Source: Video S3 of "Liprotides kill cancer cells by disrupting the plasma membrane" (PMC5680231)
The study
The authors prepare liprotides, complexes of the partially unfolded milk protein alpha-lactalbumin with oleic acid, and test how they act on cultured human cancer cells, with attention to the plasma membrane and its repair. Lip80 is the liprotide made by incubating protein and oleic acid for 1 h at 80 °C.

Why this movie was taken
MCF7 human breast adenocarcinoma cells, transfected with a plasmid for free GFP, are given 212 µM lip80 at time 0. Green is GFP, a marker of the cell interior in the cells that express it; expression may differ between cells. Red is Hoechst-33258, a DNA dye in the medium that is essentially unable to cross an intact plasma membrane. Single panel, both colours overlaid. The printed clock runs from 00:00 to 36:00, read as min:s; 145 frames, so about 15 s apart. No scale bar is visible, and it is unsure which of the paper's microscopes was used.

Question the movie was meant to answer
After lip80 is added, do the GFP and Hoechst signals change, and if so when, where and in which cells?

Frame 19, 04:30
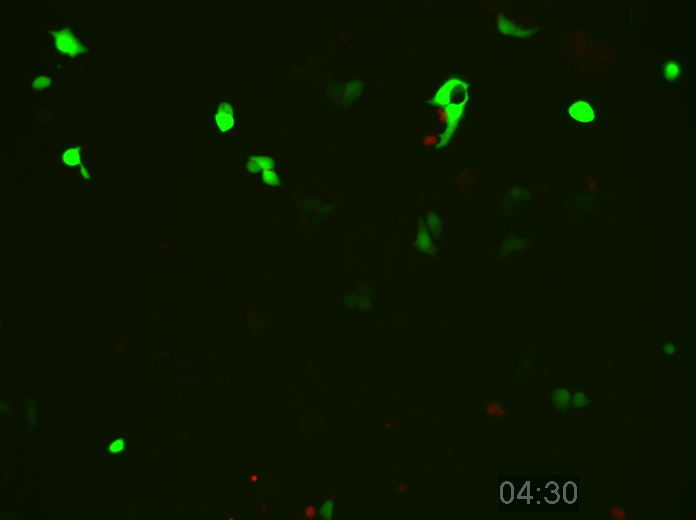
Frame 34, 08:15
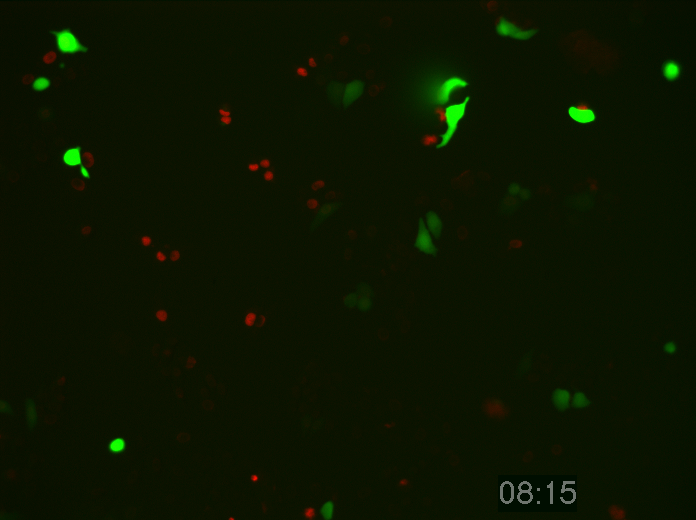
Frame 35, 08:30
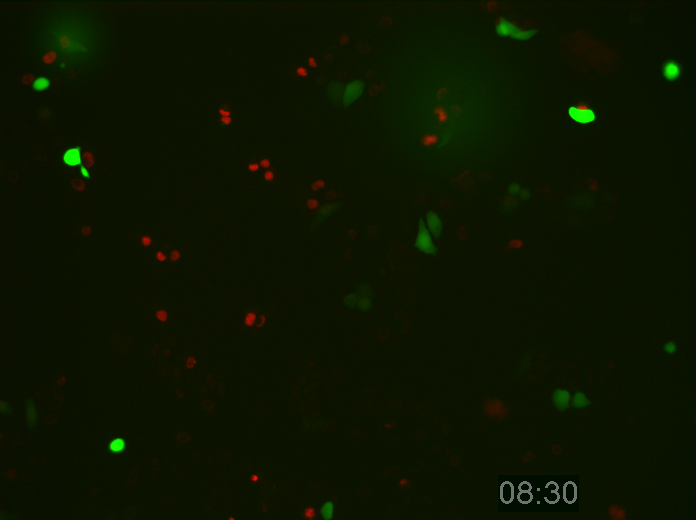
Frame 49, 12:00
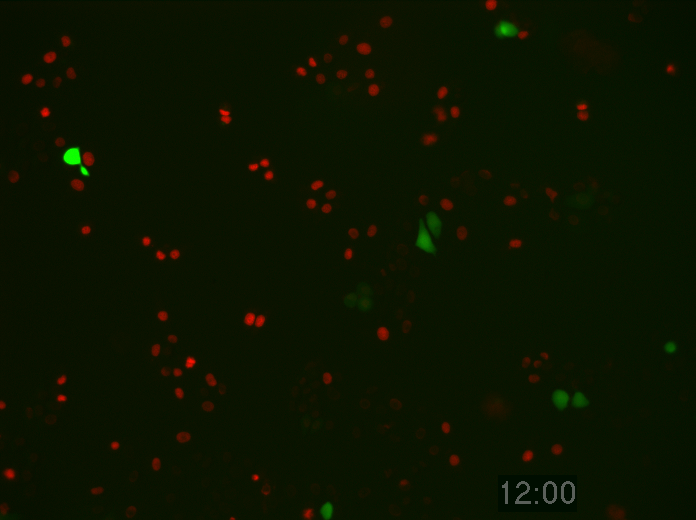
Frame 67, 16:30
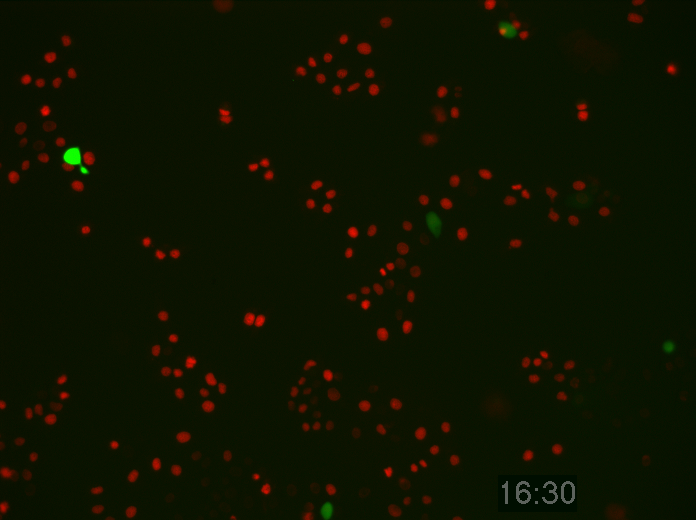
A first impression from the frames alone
Dye-sized leak precedes the GFP-sized breach: permeabilisation in two steps. Hoechst appears faintly at nuclei of cells that still hold all their GFP, often minutes before a sudden GFP loss and steep staining. My earlier measurements put the pre-rupture stain mostly at 5-16% of its later level in 12 cells. Small oleic acid defects, repeated resealed wounds, or a calcium-triggered dye route are possible (inference). Without an untreated control, slow basal Hoechst entry is not excluded.

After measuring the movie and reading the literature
Small dye leaks in before GFP leaks out
In liprotide-treated breast cancer cells, a small DNA dye was already seeping slowly into the nucleus before the sudden loss of GFP in 30 of 31 nuclei measured, typically about four minutes earlier; how the dye gets in is untested.

Does a membrane attacked by liprotide fail at once or by degrees? The tests that would settle the cause (untreated and unlit cells, oleate alone, graded dyes, channel blockers, a calcium reporter) cannot be run here. What can be tested is order.

The order holds. In 30 of 31 nuclei of cells with a clean one-step GFP loss, Hoechst entry came first, by a median of 3.75 min and up to 12.5 min; in one it did not, and two leads were only one or two frames. Some nuclei may share a cell. Just before GFP vanished the stain was a median 6% of its final level, but 22-29% in two nuclei. In the 19 unsaturated cases cell GFP stood at a median 1.03 of its start (0.81-1.34), then nuclear GFP fell to 4% within about two frames. Dye uptake then steepened about 17-fold. Of 213 nuclei, mostly untransfected, 191 show a clear slope jump. Own-cytoplasm red hardly moves, and 3 of 3 already-dead nuclei are bright from frame 1, so neither bleed-through nor late dye explains it.

All five other movies opened show faint before bright nuclei, but only S6 and S7 carry a GFP-tagged protein. In S7, 3 of 3 measured cells stained before losing it; in S6, 3 of 3 stained but kept it to the end. Red values there are less clean than in S3.

What is the early route? Repeated GFP-sized wounds would have cost GFP (inference). Calcium influx as trigger looks unlikely: the faint phase occurs without external calcium, and two S6 cells stain long before ANXA6 moves, a third without it moving; a fourth, unmeasured cell recruits ANXA6 with only very faint stain. Basal entry remains possible, although the ramp starts after a lag (frame 23 in S3, 49 in S4; dose and calcium confounded, late-rupturing nuclei only). Onset and steep rise also correlate (0.71), as progressive damage or shared exposure would predict. I favour a progressively oleate-disordered membrane (about 50%, inference); a dye-permeable channel is the main rival.

The paper reports rapid puncture and GFP release and discusses cumulative damage; its Fig 5c-d stills show the faint stain uncommented, and it never times the order. Small-before-large permeability is a known principle. What is left as new is the per-cell timing under liprotide, and the caution that faint Hoechst did not mark rupture in these MCF7 cells.

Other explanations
1. Channel opened by Ca2+ from stores (KCa3.1-type Hoechst uptake, PMC7948979) or HAMLET's cation current (PMC3591364): about 20%. For: same dye, works without added external Ca2+. Against: S4 and S7 lack external Ca2+; 3 of 3 measured S6 cells stain while ANXA6 is still cytosolic. A small store release is not excluded; needed test (blockers, calcium reporter) cannot be run.
2. Slow basal entry into intact cells: about 15%. For: dye only 'essentially impermeable'; the source's PI curves in PBS are above zero (Figs 2a, 4b); no untreated Hoechst movie. Against: lag and acceleration; dye present from frame 1 in 3 of 3 dead nuclei.
3. Light-induced permeabilisation: about 7%, untestable.
4. Repeated resealing GFP-sized wounds: about 5%. Against: full-opening uptake is about 7% of plateau per frame and GFP is lost in about two frames, so 6% of plateau would cost much GFP, yet retention is 1.03 (inference; assumes uptake rate scales with open time). Smaller resealing defects are not excluded and merge with the main explanation.
5. Bleed-through or overlapping dead nuclei: under 1% in S3 (untransfected nuclei, own-cytoplasm control).

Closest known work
Nearest opened: PMC7948979 (passages): Ca2+-evoked Hoechst 33258 uptake via KCa3.1 in cervical cancer cells, also without added external Ca2+; control uptake negligible over 20 min. Same dye entry without lysis; different trigger and cells, no rupture.
PMC5680231 (source, opened): same movies and the cumulative-damage idea; no two-step order or timing.
PMC3591364 (passages opened): HAMLET activates a non-selective cation current within minutes; authors argue against mere membrane disruption. Ions, not dye versus protein.
PMC2826418 (passages opened): HAMLET makes vesicles leak small fluorophores and raises fluidity; no live-cell order.
PMC6294780 (passages opened): Ca2+ enters minutes before propidium in pyroptosis; same principle, gasdermin pores.
PMC3770648 (abstract only): BAMLET haemolysis, oleic acid key, amiloride and BaCl2 protect.
Left as new: the single-cell timing and size of dye entry before GFP loss under a liprotide.

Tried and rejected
Rejected for S3: drift, frozen or spliced frames, bleed-through, dead-nucleus overlap; linear basal entry from time 0 (only in late-rupturing nuclei, a selected group).
Measurements against or unclear: onset/half-rise correlation 0.71; automatic kink over all nuclei at 15% of plateau, higher than the GFP-aligned 6% because smoothing biases it upward; integrated GFP down to 0.81 in some cells; in S6 pixels with bright green at frame 30 average 27.8 in red against background 15.0, which may be crosstalk or the white clock and scale bar, so S6/S7 red values are less safe than S3, although the stain in S6 is a nuclear rim absent at frame 30. S7 red dips at frames 190-220 with focus. The ANXA6 percentile index is contaminated by neighbours in cell B, so recruitment times were read from frames. A first tracing script returned nothing and was rewritten.

